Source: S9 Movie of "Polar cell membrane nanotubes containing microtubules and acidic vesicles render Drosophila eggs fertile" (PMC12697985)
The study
The authors image Drosophila egg chambers in late oogenesis. Two polar cells, which lie at the centre of the border cell cluster, can send a thin protrusion towards the oocyte, at the site of the micropyle, the opening in the eggshell for sperm. The authors test what this protrusion needs.

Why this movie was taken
It is one of a set that disturbs microtubules. A dissected, cultured stage 12 egg chamber is kept in 66 µM nocodazole, a microtubule-depolymerising drug, while its polar cells also overexpress Spastin, which promotes microtubule disassembly (upd-Gal4; UAS GFP/UAS spastin; the main text writes UAS mCD8-GFP). Other movies show DMSO, nocodazole alone and Spastin alone. Green is GFP made only in the polar cells, and it would also label any protrusion; grey is the transmitted-light image. Single panel. The caption gives 2 h in total; the methods give one frame every 2 min, which does not quite fit 46 frames. No clock. Scale bar 20 µm.

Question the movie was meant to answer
What do the polar cells and any protrusion from them do over time under this combined treatment?

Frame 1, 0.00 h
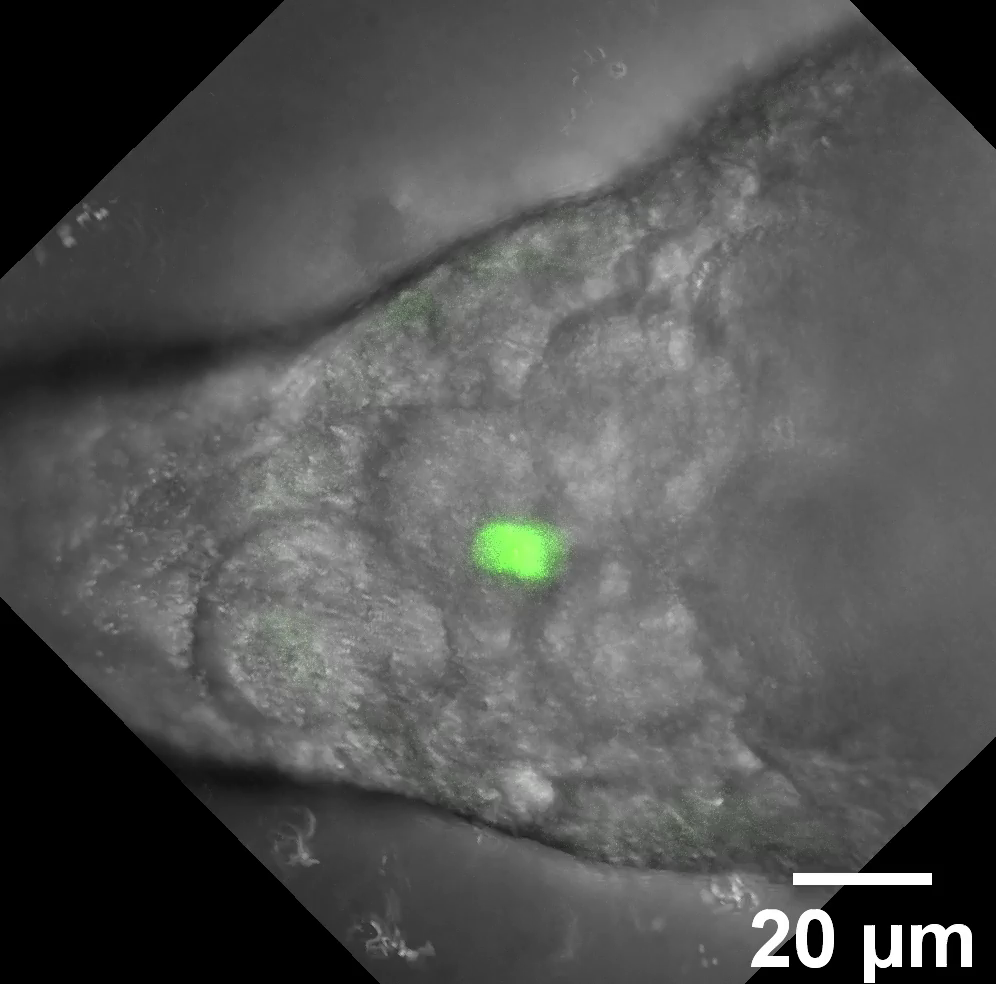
The two polar cells sit at the centre of the border cell cluster, and this experiment asks whether they can build or keep a protrusion when their microtubules are attacked in two ways. Earlier in oogenesis, polar cells secrete the JAK/STAT ligand Unpaired, which specifies neighbouring follicle cells as border cells (PMC4938652). The cluster then migrates between the nurse cells to the oocyte and, with the centripetal follicle cells, helps form the micropyle. A thin polar cell process is thought to hold the sperm channel open while eggshell is laid down around it. Here nocodazole limits tubulin polymerisation in every cell, whereas Spastin severs microtubules only in the polar cells.

At the start, the polar cells form one compact, blunt, strongly GFP-positive body about 13 µm long and 10 µm wide, too bright to separate the pair clearly. They lie among the granular nurse cell remnants, whose large rounded outlines persist as expected after dumping and reach past them on both sides, leaving about 20 µm to the smooth, yolk-filled oocyte. No GFP-labelled process enters that gap. The protrusion may be absent, too faint, or out of this focal plane; one frame cannot tell failed extension from earlier retraction. The unlabelled outer border cells cannot be distinguished, and the faint signal elsewhere is probably background.

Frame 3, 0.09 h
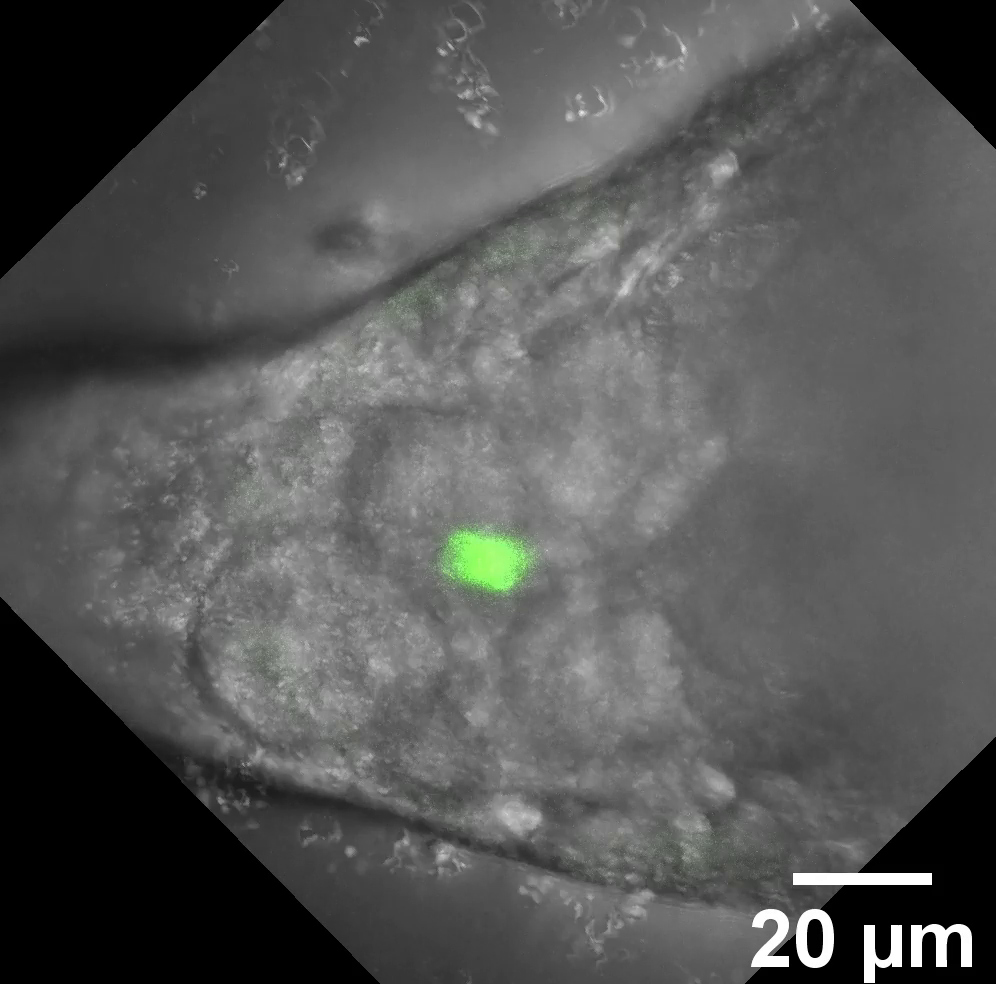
The polar cells still show no protrusion, and their compact GFP-positive body keeps its size and blunt shape. It shifts about 5 µm away from the oocyte, mostly in the first few minutes, but this is probably passive. The oocyte-facing borders of the nearby nurse cell remnants shift the same way, by at least 2-3 µm and by as much as the polar cells just beside them, while the most anterior remnant moves less and the chamber's outline widens. The tissue is therefore deforming around the polar cells rather than the cells clearly crawling. Settling or contraction of the surrounding follicle cells could cause this, and the altered nurse cell texture suggests that a focus change contributes.

Because remnants reach past the polar cells on both sides, a labelled process would have to span roughly 20 µm to meet the oocyte. None appears, so the drugged, Spastin-expressing cells give no sign of outgrowth yet, although five minutes is too short to show they cannot.

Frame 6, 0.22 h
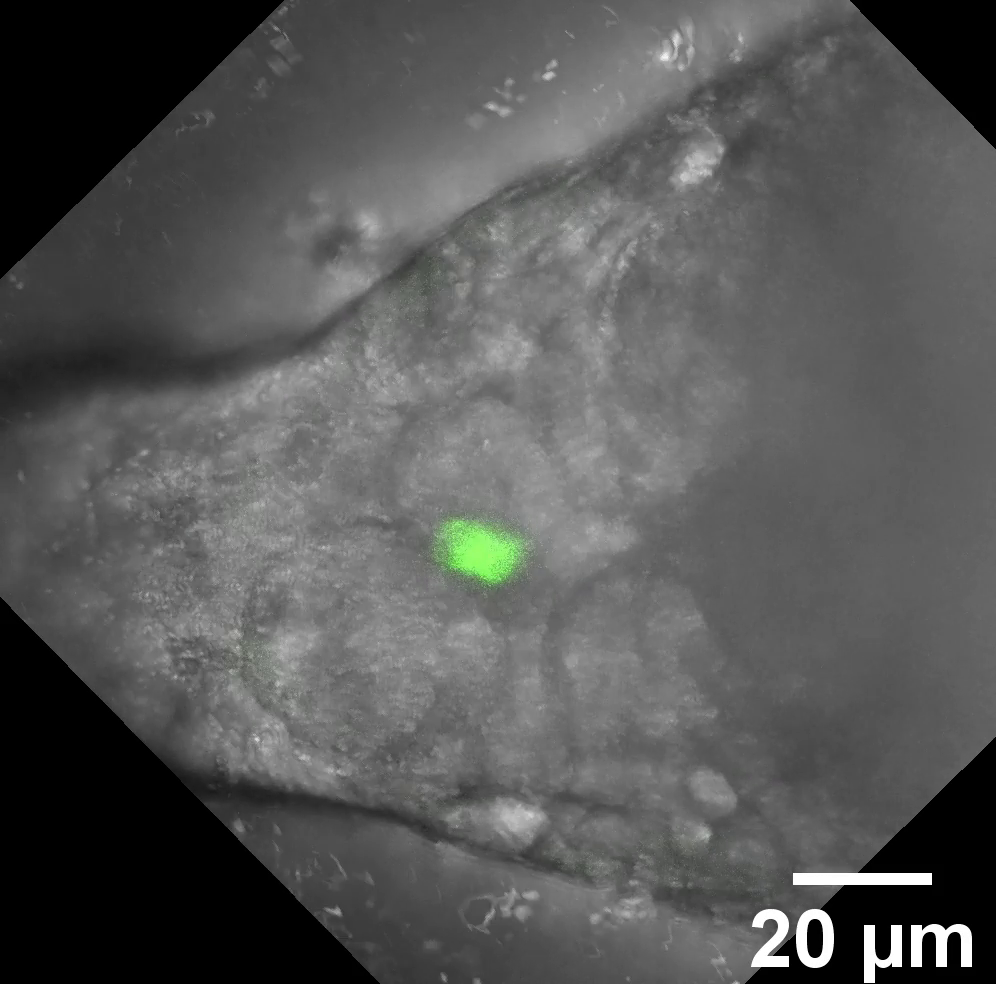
The polar cells still extend no protrusion. Their GFP-positive body keeps its compact, blunt shape and moves only about 1-2 µm, so over these eight minutes the drugged, Spastin-expressing cells neither reach toward the oocyte nor obviously round up or break apart. Because a compact body was there from the start, its shape alone cannot be credited to microtubule loss.

The nurse cell remnants change more. The anterior borders of the two most distinct ones shift roughly 6-9 µm toward the oocyte, slowly at first and then mostly in the last few minutes, while the chamber wall beside them deforms. The polar cells do not follow, so they are not carried along with these remnants. Squeezing by the surrounding muscle or follicle cells could cause this. Stretch follicle cells are known to surround the remnants by stage 12 and to acidify and degrade them by stage 14 (PMC6613820), but an abrupt shift within minutes is not what that would look like. Remnant texture and cell boundaries also change, so part of the shift may be a different optical section.

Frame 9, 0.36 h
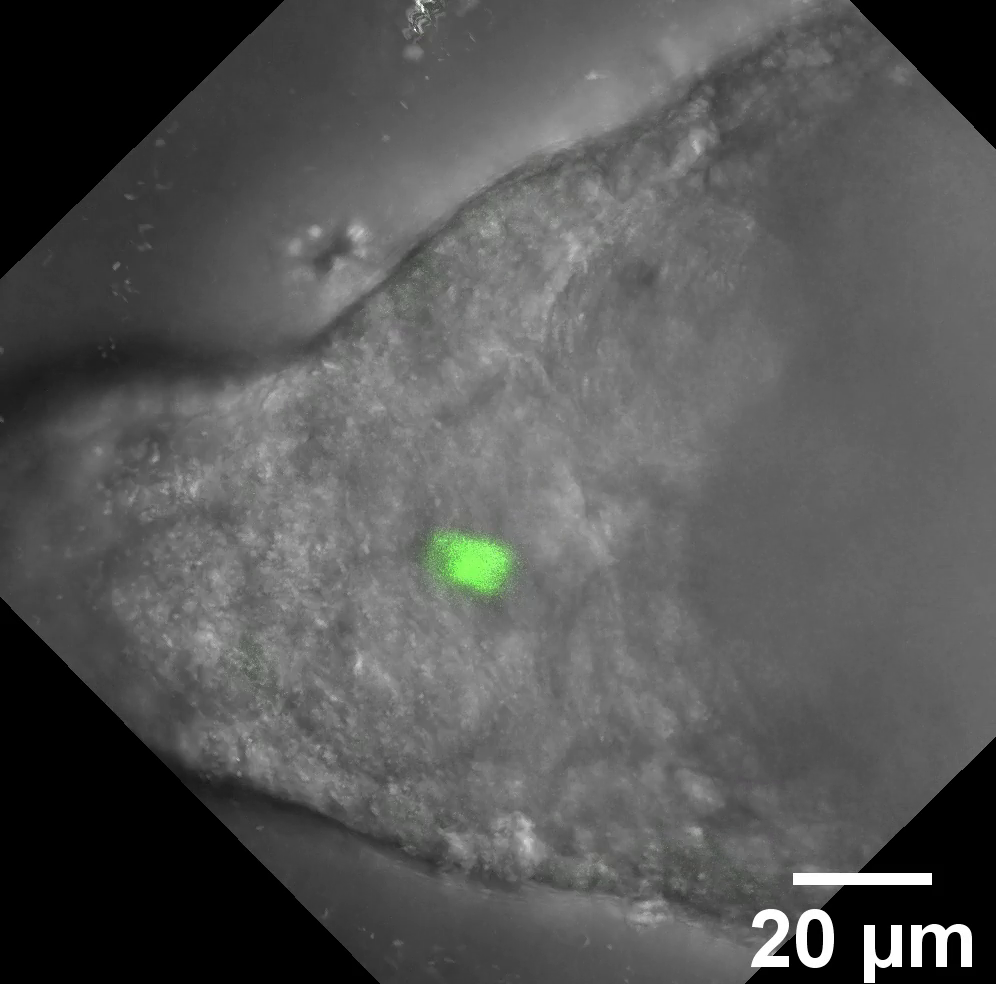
The polar cells still send no GFP-labelled process toward the oocyte. Their labelled body keeps its length of about 13 µm and blunt ends, and drifts only about 2 µm, sideways and slightly away from the oocyte. Its anterior end looks dimmer than its oocyte-facing end only in the last frame, perhaps because one of the pair is tilting out of the focal plane; the two ends were about equally bright just before. That is too brief to show the cells changing shape, and it gives no evidence of outgrowth.

The nurse cell remnants lose their clear rounded outlines step by step, first the larger one anterior to the polar cells, then the one beside them, and fine granular material fills the view. Stretch follicle cells acidify and degrade remnants late in oogenesis, but acidification alone was followed over about an hour in other chambers (PMC6613820). Loss across the whole group in eight minutes, while the chamber wall also bulges outward by a few micrometres, fits the tissue rolling or settling through the focal plane better. This strengthens the optical-section reading of the earlier shift in the remnants' borders.

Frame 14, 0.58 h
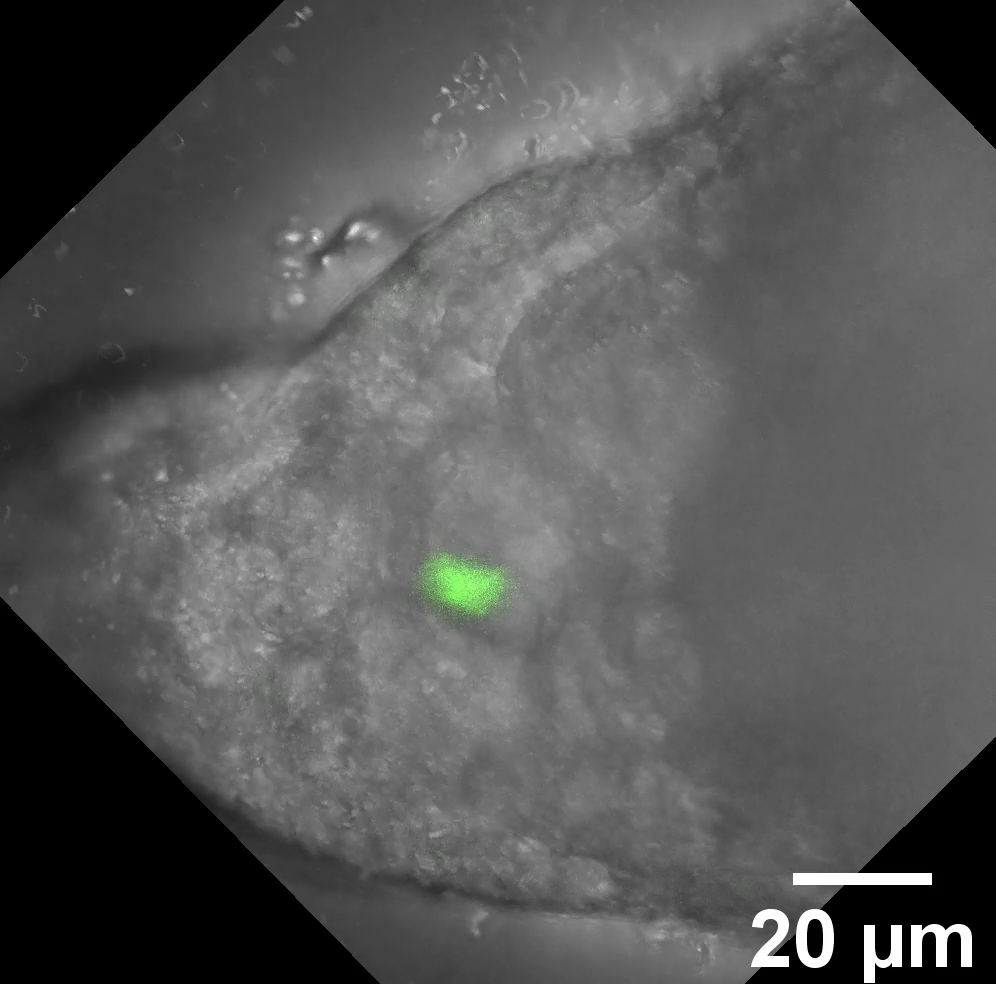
The polar cells still hold no process. Their GFP-positive body stays about 13 µm long and blunt, drifting about 3 µm sideways and barely along the anterior-posterior axis. The chamber wall on that side moves outward by a similar amount, so the drift is probably passive. The GFP signal loses some of its bright core and a shallow notch appears on one side, perhaps where the two cells meet. Tilt or a focus change could also explain this; it is not clear evidence of microtubule loss.

A rounded nurse cell remnant bordering the oocyte, to one side of the polar cells, becomes sharply outlined again. This supports the view that the earlier loss of outlines was optical, not clearance. Its anterior border and its border with the oocyte both shift roughly 7-8 µm anteriorly, mostly in the middle of the interval, so it is probably being displaced whole. Pressure from the oocyte, contraction of the surrounding muscle or follicle cells, or rolling could do this.

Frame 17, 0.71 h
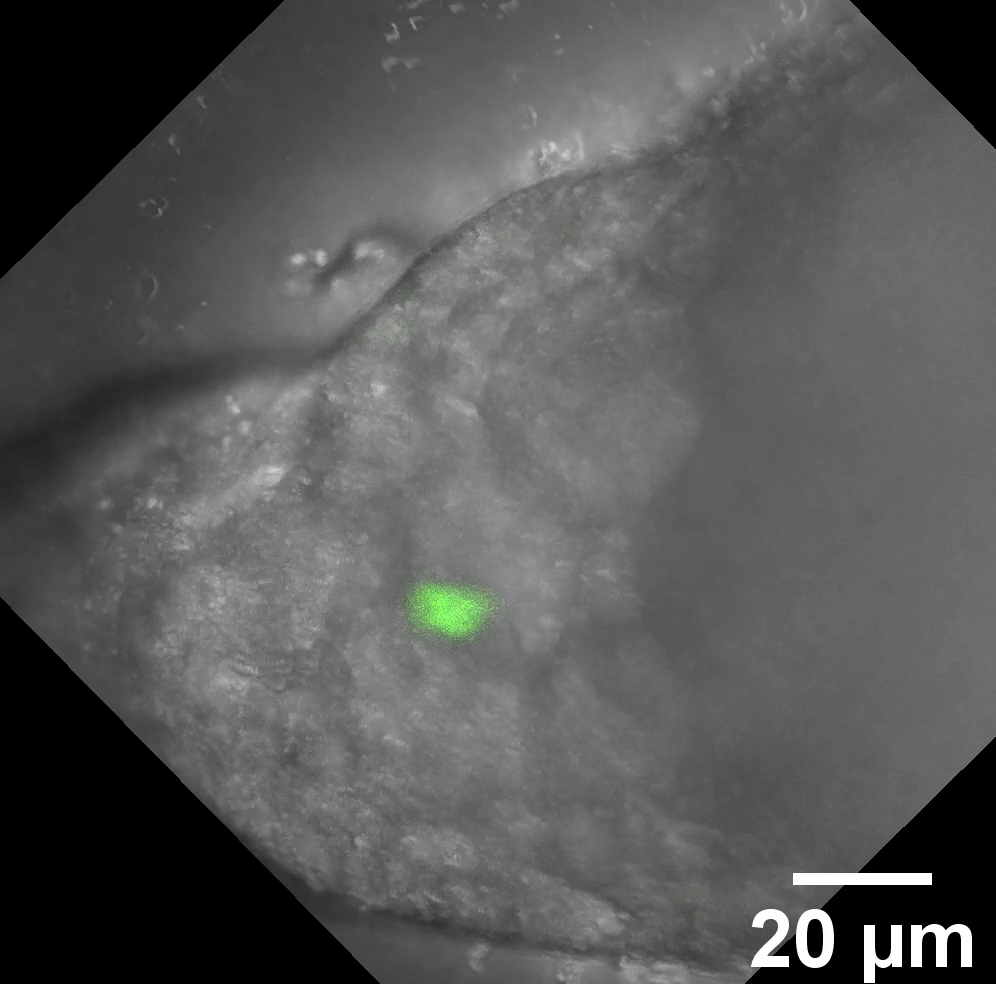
The polar cells still hold no labelled process, now about 40 minutes in. Their GFP-positive body remains about 13 µm long and blunt, with its bright core intact, so the cells show no progressive collapse or fragmentation that could be blamed on microtubule loss.

The body drifts steadily, about 3-4 µm sideways and 2 µm away from the oocyte. Both chamber walls now shift the same way, so the whole chamber is probably rolling or settling and carrying the cells along; outward movement of one wall need not mean widening.

The oocyte's anterior border advances further, by roughly 4-5 µm beside the polar cells, mostly late in the interval. It narrows the gap to them slightly, yet the cells do not extend into it. A rounded body on their oocyte-facing side becomes clearer midway, then blurs, as does the neighbouring remnant. It could be another remnant or part of the border cell cluster; its brief clarity fits a changing optical section. Oocyte pressure or contraction of surrounding tissue could also contribute to the border's advance.

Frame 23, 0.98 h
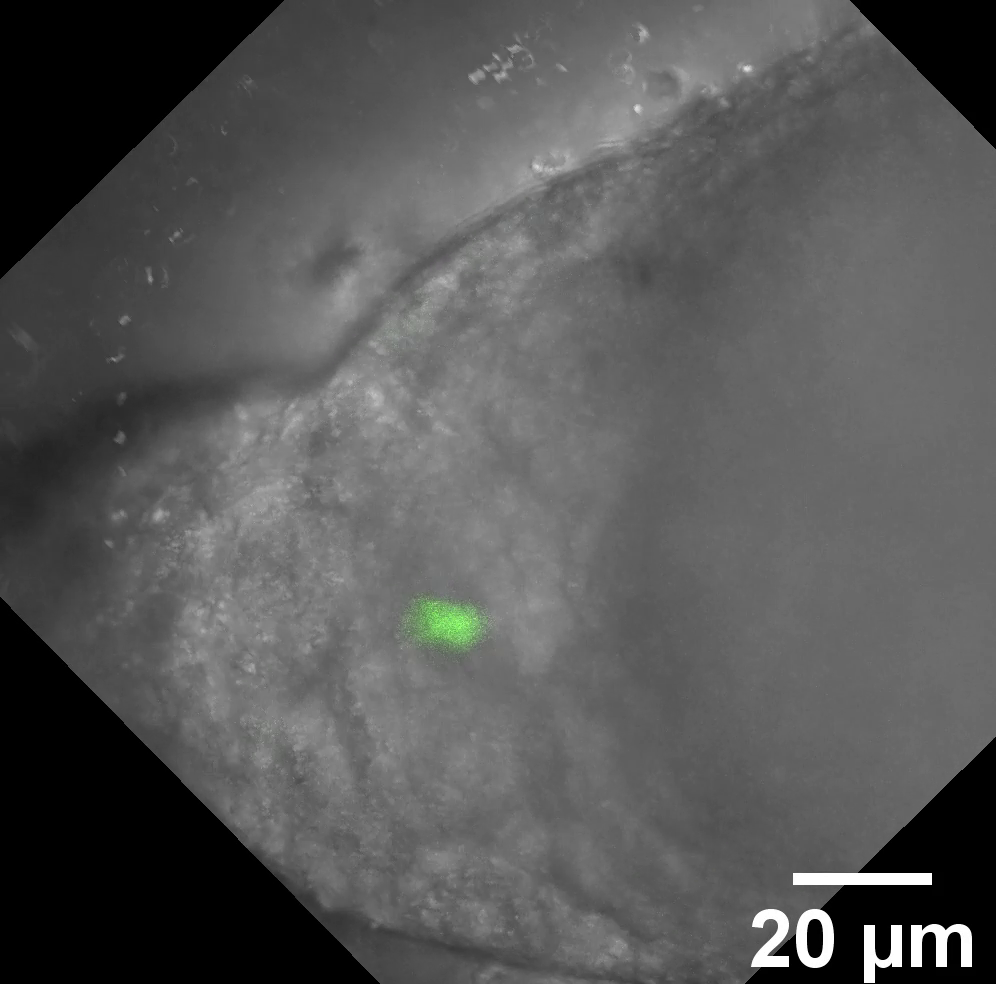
The polar cells still extend no labelled process, now almost an hour in. Their GFP-positive body stays blunt and about 12-13 µm long. It moves roughly 2 µm sideways in the first five to eight minutes, then nearly stops. The chamber wall on one side and the tissue around the cells shift the same way, so they are probably still carried passively.

Their GFP signal falls by about a third and turns grainier, and the anterior end becomes distinctly dimmer than the oocyte-facing end, where the two had been about equal. The labelled outline also narrows to about 8 µm, from about 11 µm at the start. Part of that narrowing follows from the loss of signal, because a dimmer edge drops out of view and the early signal was saturated. Bleaching or the cells leaving focus could explain the rest as well as real shrinkage; without fragmentation, it is not evidence that the cells are dying.

The oocyte border advances a further 5 µm or so beside the polar cells, and more to one side, while its lobed outline becomes a smoother curve. The oocyte may be pressing into the collapsing remnants, although their fading borders mean a different optical section could contribute. The gap to the polar cells narrows to about 16 µm, but only from the oocyte's side.

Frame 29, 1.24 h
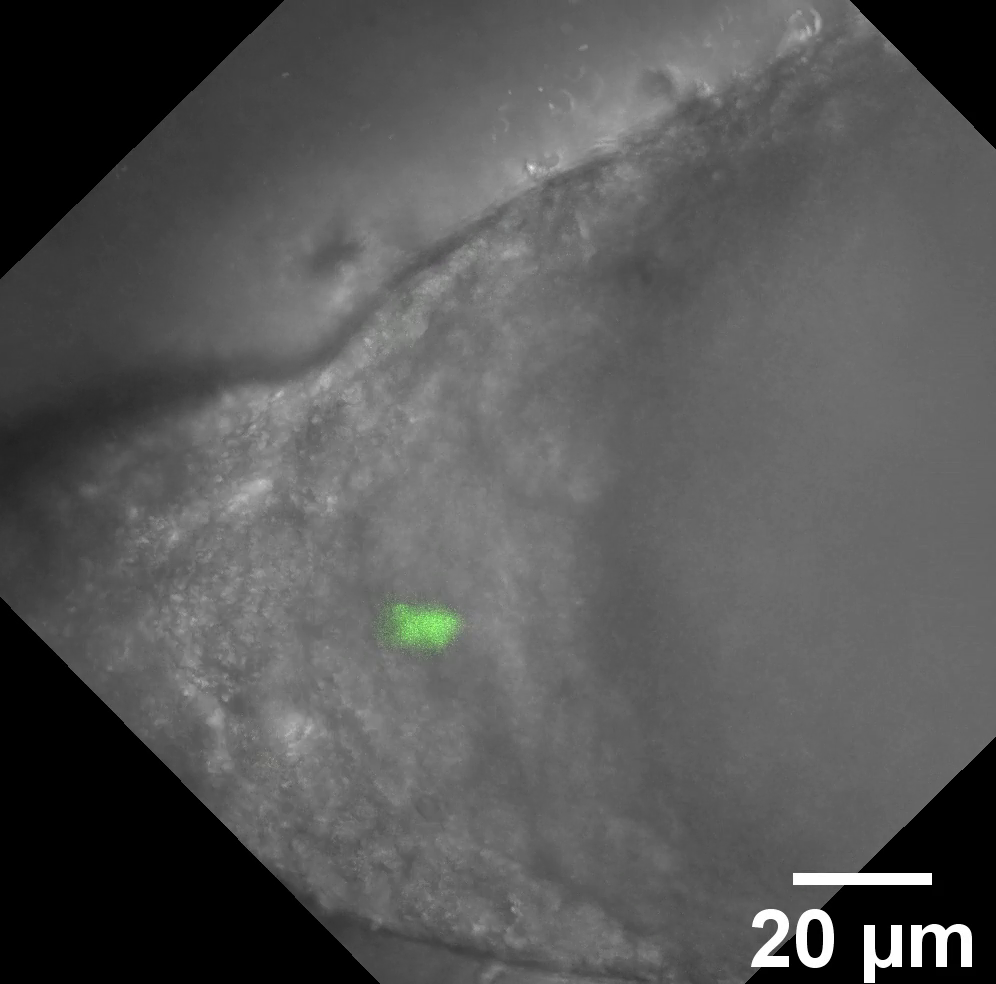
The polar cells still extend no labelled process after about 75 minutes, and instead move roughly 3-4 µm away from the oocyte, fastest early in the interval and then slowly. The oocyte's anterior border shifts the same way by a similar amount, so the gap stays near 16-17 µm. The oocyte is probably pressing into the remnant tissue and displacing the cells with it, although chamber rolling could also contribute. Nothing in their blunt outline suggests crawling.

Their GFP-positive body keeps its length of about 12 µm and a bright oocyte-facing part. Its dimmer anterior fringe, about 3-4 µm long, persists without spreading, so the weakening noted earlier has not become fragmentation or collapse.

A bright streak among the anterior nurse cell remnants sharpens and also moves about 2-3 µm anteriorly. The tissue ahead of the polar cells therefore travels largely with them, and there is little sign that it is being compressed between them and the streak. This fits bulk movement of the tissue better than cells pushing through it. Other remnant details blur while a rounded one brightens, which fits a changing optical section better than rapid clearance.

